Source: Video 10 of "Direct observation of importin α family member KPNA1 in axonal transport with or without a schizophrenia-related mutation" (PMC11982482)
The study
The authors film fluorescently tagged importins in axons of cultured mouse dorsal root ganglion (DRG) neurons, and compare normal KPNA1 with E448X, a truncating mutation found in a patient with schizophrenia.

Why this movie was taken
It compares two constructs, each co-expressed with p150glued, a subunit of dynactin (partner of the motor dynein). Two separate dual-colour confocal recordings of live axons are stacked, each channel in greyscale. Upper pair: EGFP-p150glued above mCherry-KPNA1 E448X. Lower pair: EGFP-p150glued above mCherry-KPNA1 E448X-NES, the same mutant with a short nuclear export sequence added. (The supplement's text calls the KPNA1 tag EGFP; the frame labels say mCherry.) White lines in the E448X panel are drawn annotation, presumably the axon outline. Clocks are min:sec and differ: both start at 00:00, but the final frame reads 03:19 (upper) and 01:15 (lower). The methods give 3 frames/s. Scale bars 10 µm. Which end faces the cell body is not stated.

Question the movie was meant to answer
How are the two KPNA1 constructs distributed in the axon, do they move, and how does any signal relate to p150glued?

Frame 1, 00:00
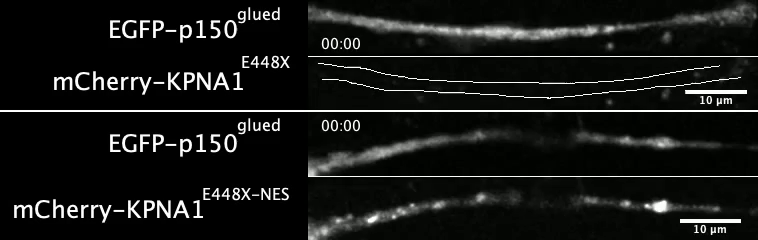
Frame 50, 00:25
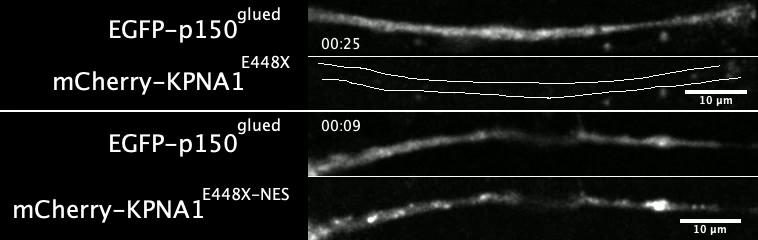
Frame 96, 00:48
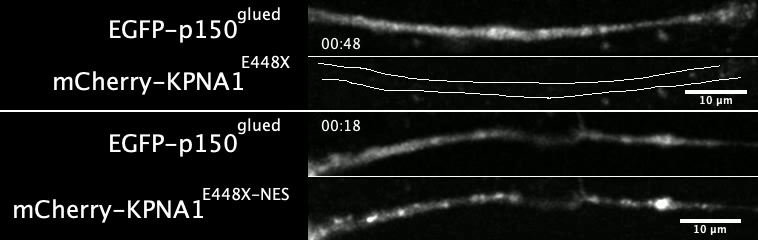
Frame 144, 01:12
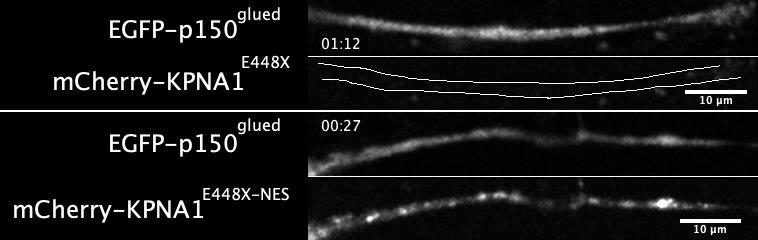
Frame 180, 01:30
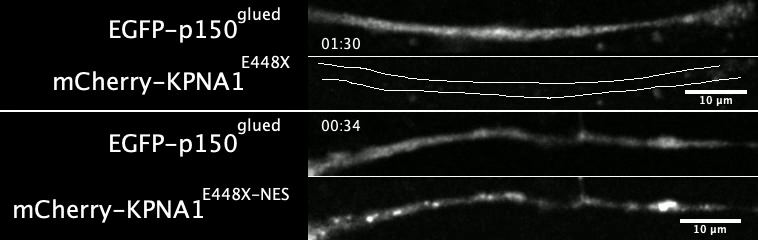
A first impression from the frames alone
NES-tagged mutant importin is mostly packed into discrete, long-lived puncta instead of filling the cytoplasm. Seen: E448X-NES forms sharp puncta and an intense mass, while p150glued in the same axon is broad and grainy. Most puncta hold position and a minority make short stop-and-go runs in both directions. Known: importin alpha is soluble, so a largely diffuse pool would be the simple expectation. mCherry resists acid and protease and can accumulate in endolysosomes, and axonal lysosomes and autophagosomes move in this stop-and-go way. Inference: some puncta may be mutant protein being degraded in organelles, or truncated protein in aggregates, and not functional importin complexes. If so, the 'rescued' axonal transport would have a different meaning.

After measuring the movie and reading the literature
Rescued mutant importin forms dots on axonal endosomes
In nerve fibres, the mutant importin with an added export signal forms lasting bright dots, but most of its light lies in a smooth background, normal importin forms dots too, and in the one marked fibre filmed 40 of 49 dot tracks follow a late-endosome marker, as the paper itself reports.

The first reader saw the export-tagged mutant importin as mostly packed into long-lived dots, and suspected degradation or aggregation. The dots are real; 'mostly packed' is not, and the paper largely addresses what the dots are.

What cannot be tested comes first. The Video 10 axon has no endosome marker. Nothing in the paper separates protein on the surface of an organelle from protein inside it, or tests degradation, aggregation or function of E448X-NES.

In Video 10 (one axon) about 20 dots per frame lie over 73 µm, and 13 of 13 main sites are occupied in 73-100% of frames. By track, 25 of 47 show no net movement; some of the rightward excess is axon drift. Signal above a rolling floor is only 15-33% of the total, where LysoTracker gives 45-61% and free mCherry 2-5%. So smooth or unresolved signal carries most of the light. A 2D version of the measure failed to separate importin from p150. The swelling is display-clipped.

The dots are not special to this mutant. Three wild-type mCherry axons give 11, 24 and 27% on the 3 µm measure, against 22% here. E448X without NES is fainter in Video 11 but about as punctate (18% against 19%).

Video 11 swaps mCherry for acid-sensitive EGFP, close to the first reader's proposed test. Dots remain. In that single axon 40 of 49 tracks follow Rab7a, against 5.8 after shifts; the paper counts 149 of 168 spots (Fig 6I). Against this, 9 tracks and 29% of peaks do not match, and E448X without NES matches Rab7a too. The colour ratio varies widely among Rab7a spots, so full bleed-through is unlikely, but no single-colour control exists. The paper also shows arrest by Ciliobrevin D, dot number not different from full length, endogenous KPNA1 near Rab7a, and lists regulated degradation as one possibility.

Best reading: most E448X-NES dots are on, in or next to late endosomes/lysosomes, as for normal importin. This is seen in Video 11 and the paper's counts, and inferred for Video 10. A purely mCherry-relic origin is weakened, not excluded, since EGFP still shines in mildly acidic compartments; aggregation is unlikely. What is left is a caution: if the protein is inside, 'restored' spots and motility would report organelle traffic, not working importin. Fig 7 draws it outside without a test. A pH-sensitive tandem tag, bafilomycin or protease protection would decide.

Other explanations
1) Degradation inside acidic lumens with mCherry build-up (about 0.2 as main cause; about 0.35 for a minority of puncta). For: Rab7a association; mCherry persists in lysosomes and can be cleaved from its partner there (PMC3931630); about half of wild-type EGFP-KPNA1 spots co-migrate with LysoTracker (Fig 4G). Against: acid-sensitive EGFP gives E448X-NES puncta too, so a purely mCherry-relic origin is unlikely; but EGFP still shines in mildly acidic late endosomes, and green-tagged wild type looks smoother (3 µm excess 12-15%) than mCherry wild type in 2 of 3 axons (11, 24, 27%), a weak hint in favour.
2) Aggregates of the truncated protein (about 0.07). Against: full-length and endogenous KPNA1 are punctate, dot number does not differ significantly from full length (Fig 5D), spots follow Rab7a. Not excluded for the swelling mass.
3) Functional importin-beta/NLS-cargo complexes (about 0.07). Against, wild type only: almost no axonal KPNA1-IPOB1 PLA and about 25% co-migration. Untested for E448X-NES.
4) Display, focus or bleed-through artefact (about 0.05). Against: spots persist and move, p150 in the same section is smoother, and the ratio spread of a check.
Rivals 1 and 2 can overlap with the Rab7a association.

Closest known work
Nearest: PMC11982482 (opened; the source). Same puncta, motility and Rab7a link, with degradation raised as one possibility for KPNA1. What is left as new is only the caution that the E448X-NES rescue could be degradative, plus the measured smooth share; neither is a new phenomenon. PMC3931630 (opened, passages): mCherry persists in lysosomes and can be cleaved from a fusion there; same pitfall, but lysosomal luminal proteins in cell lines, no importin. PMC10085801 (abstract only): red tags can be cleaved and accumulate in C. elegans lysosomes. PMC10625159 (abstract only): FMRP axonal transport and degradation via Dynlrb1 in sensory neurons; different protein. Searches returned no other paper on importin alpha in axonal lysosomes.

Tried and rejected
2D top-hat fraction did not separate KPNA1 from p150 (0.45 against 0.41), probably because it also counts axon-edge signal; this went against the 'punctate' reading and is reported but not relied on. Automatic run counting gave false runs in the frozen Ciliobrevin D axon (6 left, 3 right), so run counts are not used; pattern autocorrelation separates the two (0.90 against 0.54 at 60 unique frames). The a check value for Video 4 KPNA1 is invalid (ridge followed a panel line); redone in a check. That panel is blank from frame 400. E448X versus E448X-NES punctateness was not compared in Video 10 (burned-in outline, near background). In Video 11 the two are nearly equal (18% against 19% at 3 µm), so NES raises brightness more than punctateness there. Coincidence with p150 in the Video 10 axon is weak (0.30 against 0.15 shifted); the channels correlate (r=0.62; 0.35 time-varying), partly through shared swellings.

